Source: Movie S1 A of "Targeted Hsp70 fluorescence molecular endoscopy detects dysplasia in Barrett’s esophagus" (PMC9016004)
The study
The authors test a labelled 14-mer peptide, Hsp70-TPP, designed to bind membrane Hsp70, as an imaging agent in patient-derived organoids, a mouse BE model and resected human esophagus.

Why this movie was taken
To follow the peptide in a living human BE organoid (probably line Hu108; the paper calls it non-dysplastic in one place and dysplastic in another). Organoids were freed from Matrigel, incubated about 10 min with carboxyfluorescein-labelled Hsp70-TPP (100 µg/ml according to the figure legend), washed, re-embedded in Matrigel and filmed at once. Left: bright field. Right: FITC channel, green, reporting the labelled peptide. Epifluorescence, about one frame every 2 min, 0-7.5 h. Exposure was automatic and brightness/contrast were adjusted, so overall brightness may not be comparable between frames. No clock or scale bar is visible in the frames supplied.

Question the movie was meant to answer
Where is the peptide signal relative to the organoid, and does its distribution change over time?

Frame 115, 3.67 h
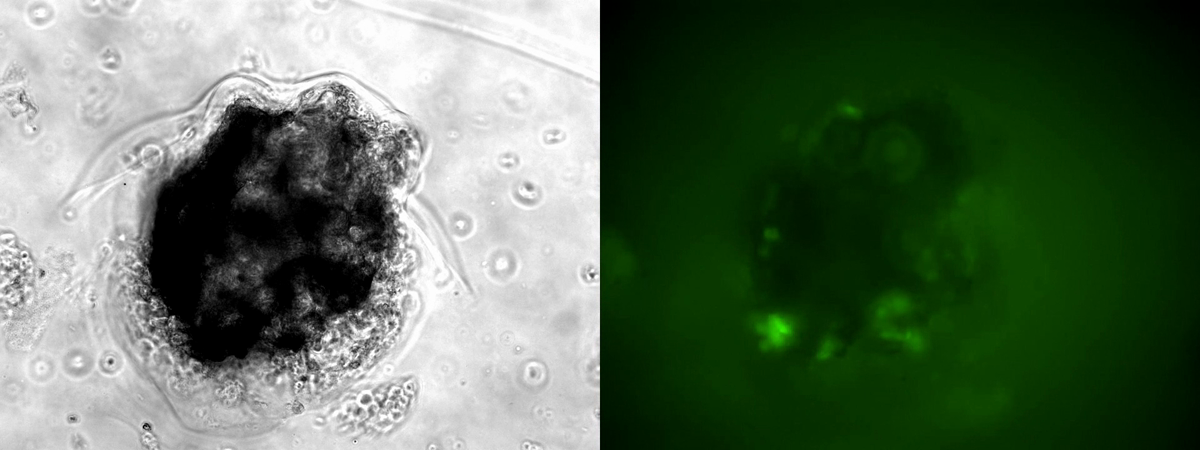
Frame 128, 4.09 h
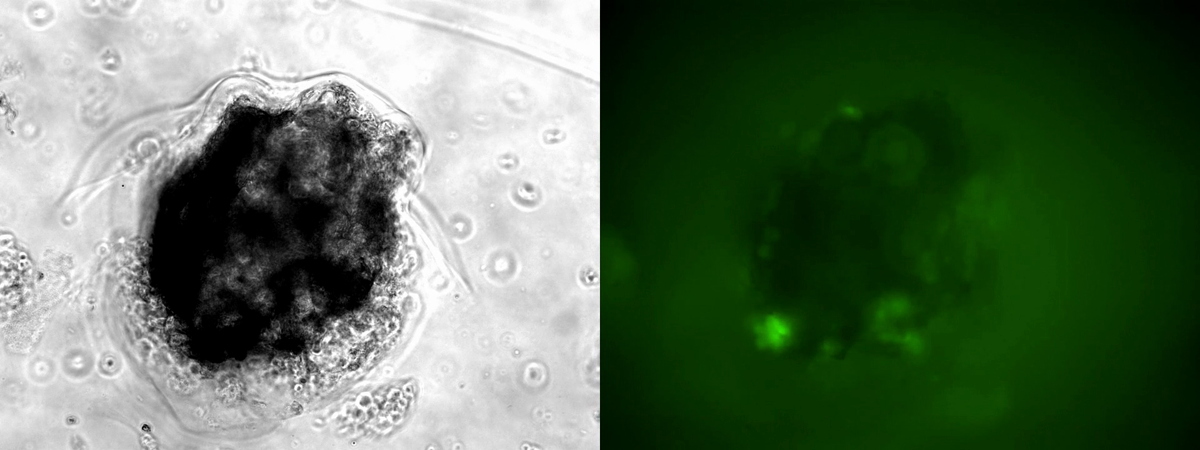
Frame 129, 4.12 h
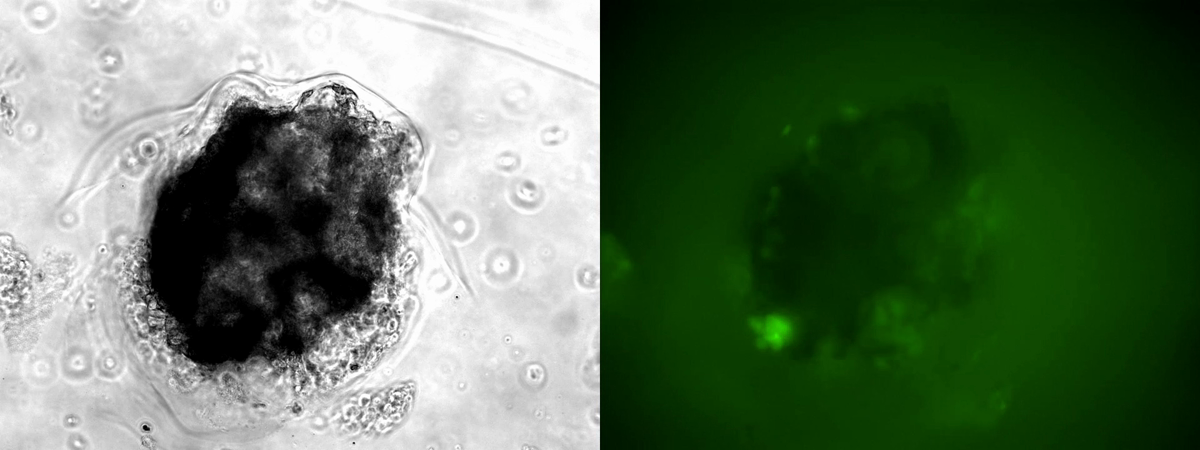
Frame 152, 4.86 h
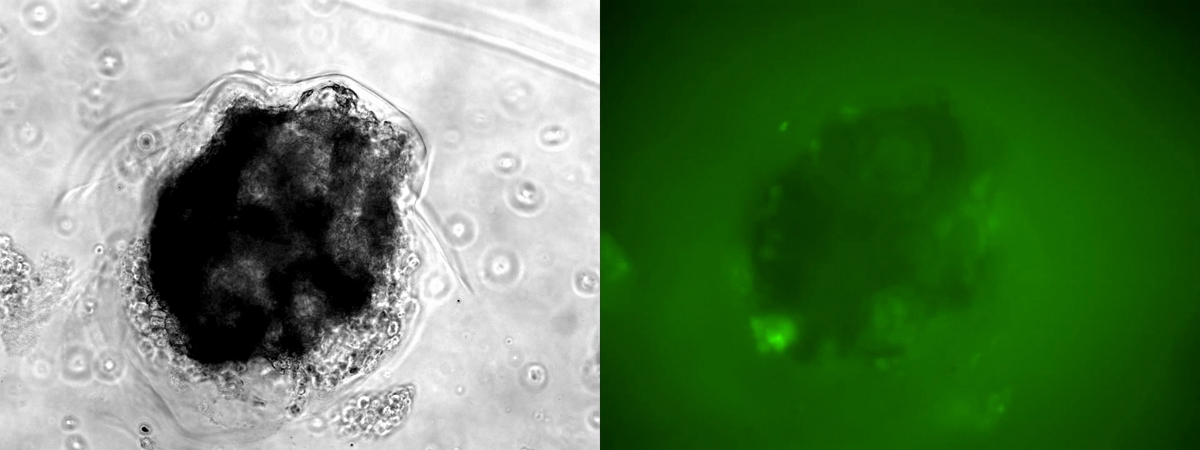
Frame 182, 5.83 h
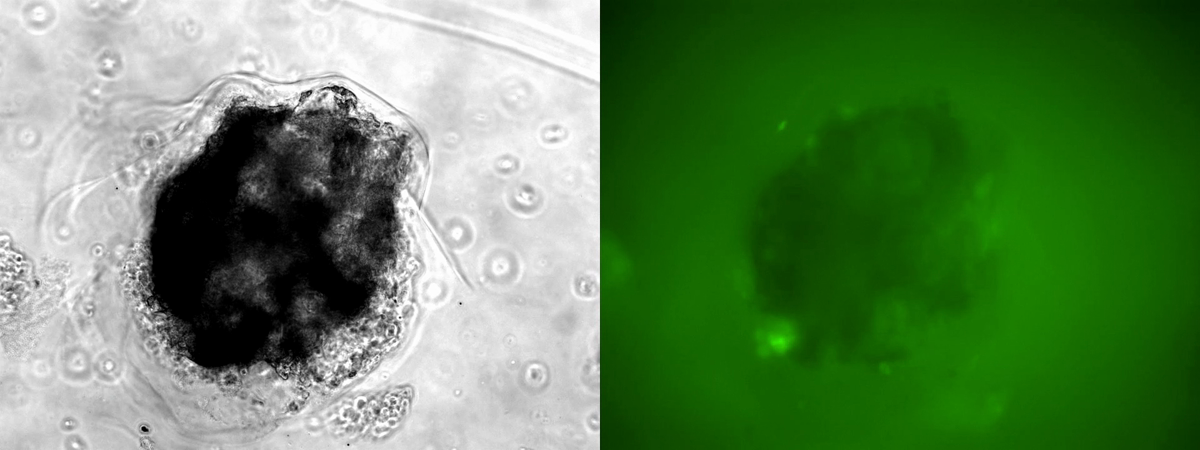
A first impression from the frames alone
Single peptide-positive spots lose signal abruptly and one at a time while neighbours stay steady. Seen: the patch between the two lower clusters drops in two steps (near 3.5 and 3.85 h). Left-flank spots go near 4.0, 5.1 and 6.2 h, each within minutes, while the lower-left group stays bright. Bleaching, exposure and contrast scaling act on the whole field and should not single out one spot. Established: rupture of the plasma membrane in dying cells can be sudden and would release enclosed peptide. Inference: the spots may be cells or membrane-bound fragments holding mobile peptide, each with its own failure time. If so, much of the signal here could mark compromised cells rather than living cells displaying Hsp70, which matters for reading the probe. Very local depth shifts or rotation of a fragment remain the main alternative.

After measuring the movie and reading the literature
Labelled spots in an organoid wink out singly
In one living Barrett's organoid, five peptide-bright spots about the size of cells each lost signal within minutes at five different times, which may be individual cells or sealed fragments leaking their contents, but no death dye or depth scan was taken to show the cause.

The tests that would settle the cause, a death dye, depth stacks and control peptide, were not part of this recording, and there is only one organoid. What follows is a confirmed observation with an inferred explanation.

The movie follows a fluorescent Hsp70-seeking peptide in a living Barrett's organoid. Late on, bright spots go out one at a time. I confirm five: two lobes of the patch between the lower clusters (3.5 and 3.86 h) and three left-flank spots (4.0, 5.15 and 6.18 h). Each falls within about 2-10 minutes and none recovers in the traces. When the upper flank spot goes, its neighbour 20 pixels away is unchanged (13.6 to 13.4). The three spots measured are cell-sized, about 13-20 µm.

Whole-field artefacts do not explain this. Real focus or stage jumps give a bright-field change of 10-15; the losses give 1.8-4.4 (median 3.3), and the same holds locally for five of five, one narrowly. One loss was also checked in the merged encoding.

Leakage from a sealed cell or fragment is the best reading, at about 55%. In three of three measurable spots the height falls without widening, and the upper flank spot leaves a dim outline. Several measurements go the other way. Only one of five leaves such an outline, and that spot's centre shifts about four pixels. Width did not respond to a real focus step in one of three controls. A blind detector found 22 local gains against 27 losses, and one edge spot dims and rebrightens in place by more than the two faintest losses. Local depth change (about 30%) cannot be excluded, above all for those two. No halo was seen, but fast diffusion would erase it, and bright field is black at the sites read out.

The first reader's wider conclusion, that signal marks compromised cells, is not supported. If leakage is right, these five bodies were sealed for 3.5-6 hours first; their state at labelling is unknown, and other spots were not shown to behave this way.

The paper describes progressive uptake without toxicity. Its stills of this organoid stop at 120 minutes and its ratio plot uses large regions; Fig. S1 could be judged only by legend. The nearest opened work is single-cell imaging of pyroptosis, where cells lose their contents one by one (PMC6294780). What remains new is small: an apparent, unreported instance with this probe, in which earlier work saw endosomal puncta in cell lines (PMC4148261).

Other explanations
1. Local depth change or rotation of a cell or fragment in a contracting organoid (about 30%). For: single-plane epifluorescence; the f129 focus step hides some spots and reveals others; an edge spot dims and rebrightens in place; width is an imperfect focus test (2 of 3 controls). Against: no local bright-field step at 5 of 5 losses, steady neighbour 20 px away, no widening in 3 of 3, no recovery. Cannot be excluded for the two faintest losses and the second middle-patch loss.
2. Expulsion or secretion of a loaded vacuole or mucin granule, or a cell extruded out of view (about 8%). Same optical signature; not tested.
3. Local quenching, e.g. acidification (carboxyfluorescein is pH sensitive, established knowledge) (about 4%). Not tested.
4. Bleaching, auto-exposure, contrast scaling, codec or splice (about 3%). Against: single spots change while neighbours do not; global steps fall on other frames; the f126-128 loss is in both encodings.

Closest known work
Nearest: PMC6294780 (passages opened), single-cell imaging of pyroptosis: cells lose membrane integrity one by one and release cytosolic and organellar content. Same: abrupt, cell-autonomous loss. Differs: macrophages, known trigger, death dyes. Left as new: only an apparent instance with this probe in one organoid, cause untested.
PMC9016004 (source, opened): same recording; reports uptake, not loss.
PMC4148261 (passages opened): same CF-labelled TPP in tumour lines; punctate endosomal uptake, scrambled peptide not internalized, PI-positive cells excluded. Differs: monolayers, puncta not cell-sized bodies, no abrupt loss in the passages read.
PMC8110618 (passages opened): cyanine-labelled peptide binds dead cells independently of its receptor. Similar caution, opposite direction (retention).
PMC8167089 and PMC12415194 (search entries only, not opened): ferroptotic pores before bursting; all-or-none dye leakage from vesicles.
No paper found on one-at-a-time loss of Hsp70-TPP in organoids (8 searches of titles and abstracts).

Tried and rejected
- First spot coordinates were about 20 px off because of the sheet title bar; redone (a check > 16).
- Cumulative bright-field registration drifted and was dropped; direct matching to f101 is good only for about f101-128.
- Gain/loss count as evidence against depth change: near symmetric (27 to 22), not used as support.
- I had taken the f157 gain for moving debris; viewing shows a spot rebrightening in place, which counts against.
- Residual outline as a general sign of emptying: clear in 1 of 5 only.
- Gaussian fit of the middle lobes: jumps to the neighbouring lobe; the third flank spot's y position hit the fit limit, so only its x and width are used.
- Halo search: none, uninformative at 2-min sampling. Hollow centre: flattened only. Bright field at the four sites read out: clipped near 0.

